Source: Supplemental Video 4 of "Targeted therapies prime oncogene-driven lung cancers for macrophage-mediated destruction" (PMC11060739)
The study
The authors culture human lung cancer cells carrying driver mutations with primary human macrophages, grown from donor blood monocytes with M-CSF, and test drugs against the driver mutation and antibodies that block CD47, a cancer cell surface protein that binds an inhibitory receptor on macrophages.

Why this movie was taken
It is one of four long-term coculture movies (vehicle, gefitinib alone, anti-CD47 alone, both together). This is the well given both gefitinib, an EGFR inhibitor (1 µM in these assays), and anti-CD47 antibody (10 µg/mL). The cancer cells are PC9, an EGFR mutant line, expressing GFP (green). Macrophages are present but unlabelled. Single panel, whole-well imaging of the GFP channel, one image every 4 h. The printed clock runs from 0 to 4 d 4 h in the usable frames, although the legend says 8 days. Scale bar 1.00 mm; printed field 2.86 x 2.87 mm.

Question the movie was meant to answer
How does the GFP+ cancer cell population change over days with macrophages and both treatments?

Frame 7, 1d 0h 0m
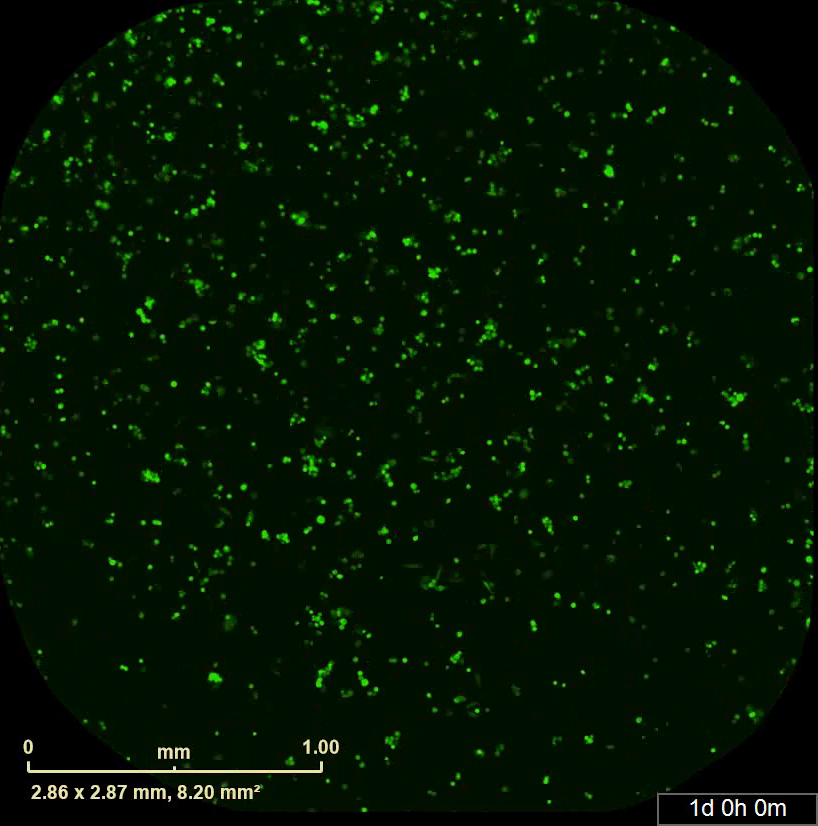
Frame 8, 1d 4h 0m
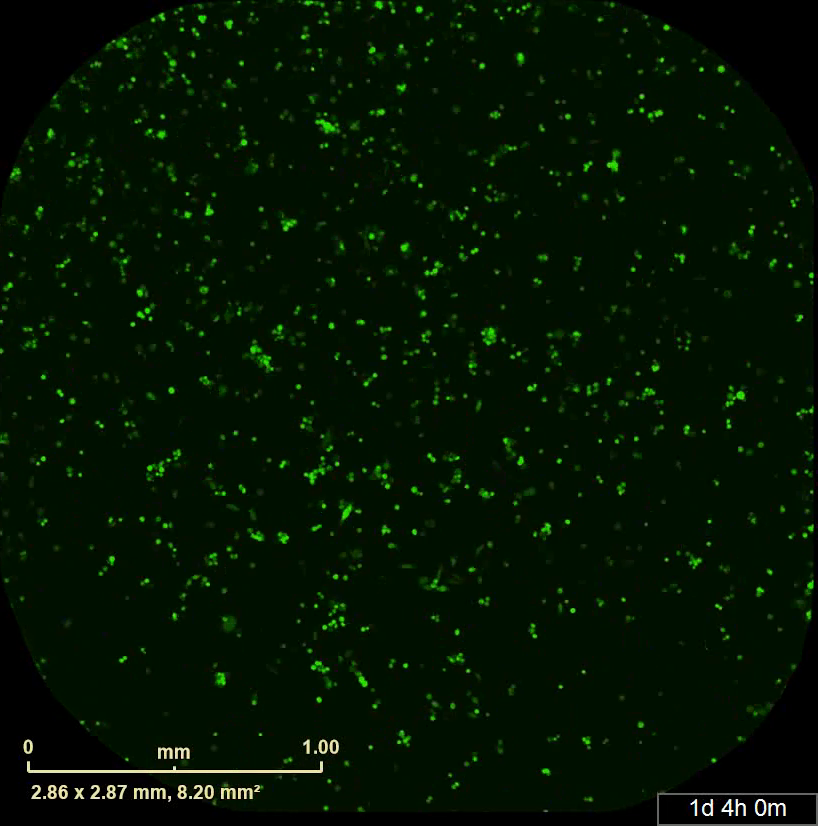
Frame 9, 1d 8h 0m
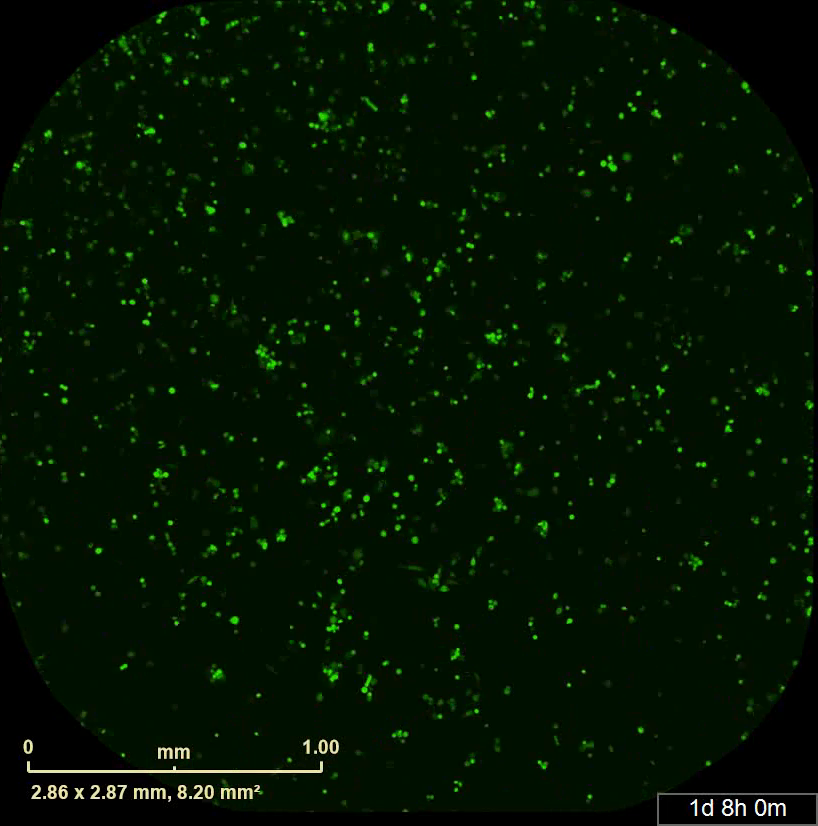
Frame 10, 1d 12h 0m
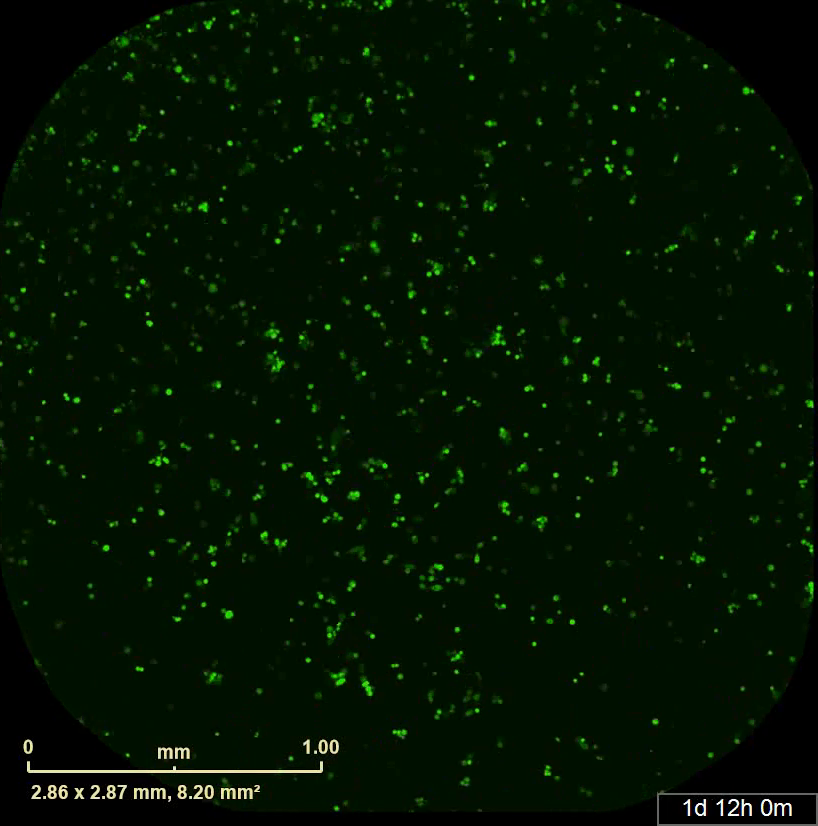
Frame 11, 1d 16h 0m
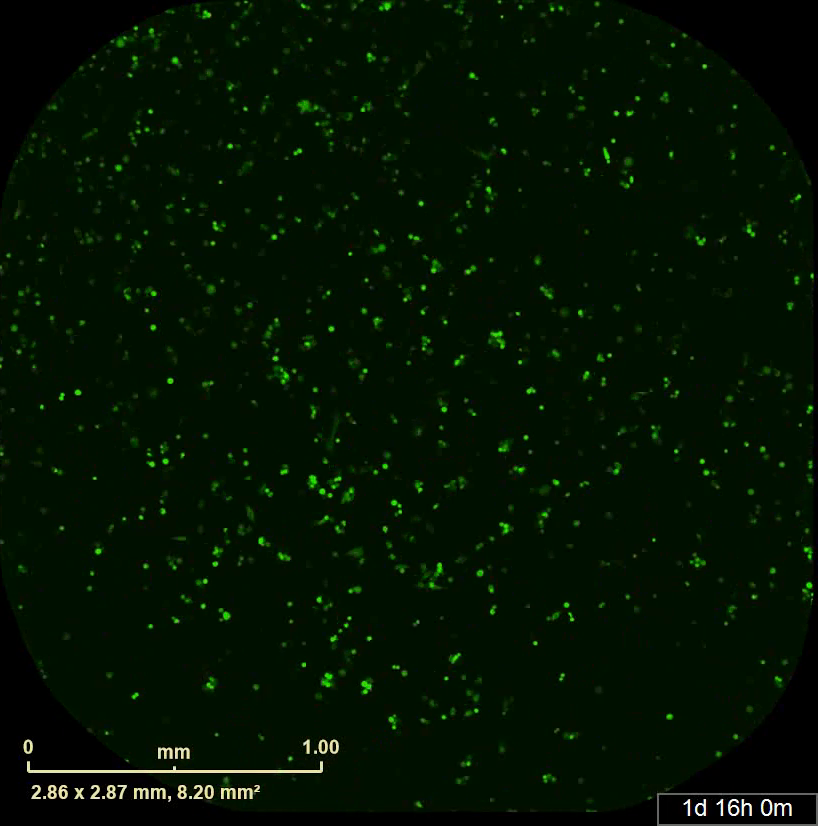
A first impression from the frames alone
The last refuge lies where cancer cells first visibly spread as a group, about three days earlier. Seen: the dim cluster that put out a straight process at about 1 d occupies nearly the same place as the spindle group at 2 d and the main survivor group at 3 d 20 h to 4 d 4 h, while almost everything around it is lost. The site was not the densest at seeding, so starting number does not explain its persistence. Inference: early firm attachment, local matrix or mutual contact may protect cells from being pulled free and engulfed. Alternatively, macrophages may simply be scarce there, allowing both spreading and survival. The background predicts depletion but not that early adhesion marks the survivors.

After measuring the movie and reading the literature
A late cancer-cell patch; early spreading predicts little
In one well given both treatments, the patch with most of the late cancer cells did hold spread-out cells on day 1, but spread cells across the well outlasted round ones in only one of four frames checked, and the surrounding region, though not the patch itself, matches where cancer cells survived in a second well.

Three tests this claim needs cannot be run: macrophages are unlabelled, 4 h steps prevent lineage tracking, and there is one combination well. What follows is about that well.

With EGFR and CD47 both blocked, the green cancer cells fall from 820 bright peaks at 1 d to 74 at 4 d 4 h. The first reader noticed that the main late patch had held visibly spread cells on day 1. That coincidence of place is real, and the site was not densely seeded.

The patch is less of a lasting anchor than described. Its cells round up at frame 10 and spread again. Its peak count doubles from 12 to 25 before falling to 12 and then, by 5 d 12 h, to none, so division or arrival took part. A compact clump elsewhere lasts longer.

Does spreading mark survivors in general? Mostly not. Elongated objects (52 to 69 per frame) did better than round ones in one of four frames, with no significant difference in the other three or within the favoured region. Early spread fraction is unrelated to survival per unit of day-1 signal (rho 0.05). It does keep a small link with late signal after controls (partial rho 0.19 to 0.20), so a weak effect remains possible.

Region does better, with limits. In the anti-CD47-alone well a focus forms in the same lower-middle part, also preceded by spread cells. That zone, 27% of the field, holds 206 of 820 combination-well peaks at 1 d and 49 of 74 at 4 d 4 h; median survival ratio is 0.123 inside and 0.055 outside. Yet the patch's own ratio, 1.26, is about ten times its zone's, and the cross-well correlation falls from 0.42 to 0.17 once height and distance from the centre are controlled. Region therefore accounts for a broad trend, and something local, perhaps division, gathering, contact or chance, is needed for the spot.

Macrophage scarcity is an attractive cause of the regional trend but is untested. The paper's phase images of other wells show uneven cover, but the sparse area in one well also lacks cancer cells, and a published focus sits elsewhere.

The paper reports foci under anti-CD47 alone and elimination by the combination; I found no mention of this transient patch or of cell spreading. The observation partly stands, the adhesion reading is not supported, and interest is low.

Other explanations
1. Local division, gathering or immigration at that spot, with region only permissive: about 22%. For: peaks double 12 to 25 while the well falls 820 to 221; gefitinib-alone signal rises for about 3 days. Against: lineage not traceable.
2. Early adhesion or contact protects cells: about 12%. For: same place; spread fraction keeps partial rho 0.19-0.20 with late signal after day-1 signal, other wells or position are controlled (0.12 without the patch), and is not weakened by position as the refuge map is; at f7 elongated objects do better (0.070 v 0.050, n 69 v 204, p 0.036 uncorrected) and 14 of 69 against 19 of 204 lie on top-10% late sites. The spread map fits late signal only near zero rotation. Against: no advantage in 3 of 4 frames (f6 0.054 v 0.054; f8 0.048 v 0.052; f9 0.046 v 0.053, p 0.88, 0.72, 0.08); none within the zone at any frame (p 0.20-0.88); spread fraction v survival ratio rho 0.05; spreading reversed; longest remnant is compact.
3. Chance choice of one patch after the fact: about 12%.
4. Illumination, focus or GFP held inside macrophages: about 4%. Cells are resolved and the patch was dimmer than the well average on day 1, but some dim round objects in f24-28 may be macrophages with debris.

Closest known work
Nearest opened: PMC11060739, the source. Same: foci left under anti-CD47 alone, no lasting survivors with both drugs. New here: only the description of a transient, placed patch in 1 combination well, and a mostly negative test of spreading. PMC6906263 (opened by keyword): melanoma resists phagocytosis despite CD47 blockade; measured in non-adherent plates, so adhesion is untested. PMC9026896 (opened by keyword, no match for adhesion, cohesion or spheroid terms). Abstracts only: PMC11673128 (ALK inhibitors plus anti-CD47), PMC12786276 (integrin and CD47 stabilisation). Nine searches found no paper on early spreading as a mark of survivors; this is not proof of absence.

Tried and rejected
Seeding density as predictor (rho 0.03). The first object test and maps let scale-bar text bleed in; redone with a tighter mask, same verdict. Raw cross-well tile correlations were weak (0.14-0.27). My first claim that position explains the patch was too strong: it covers the region, not the spot, and weakens under position covariates. Supplemental Fig 7 phase could not be used to count macrophages in the movie wells.

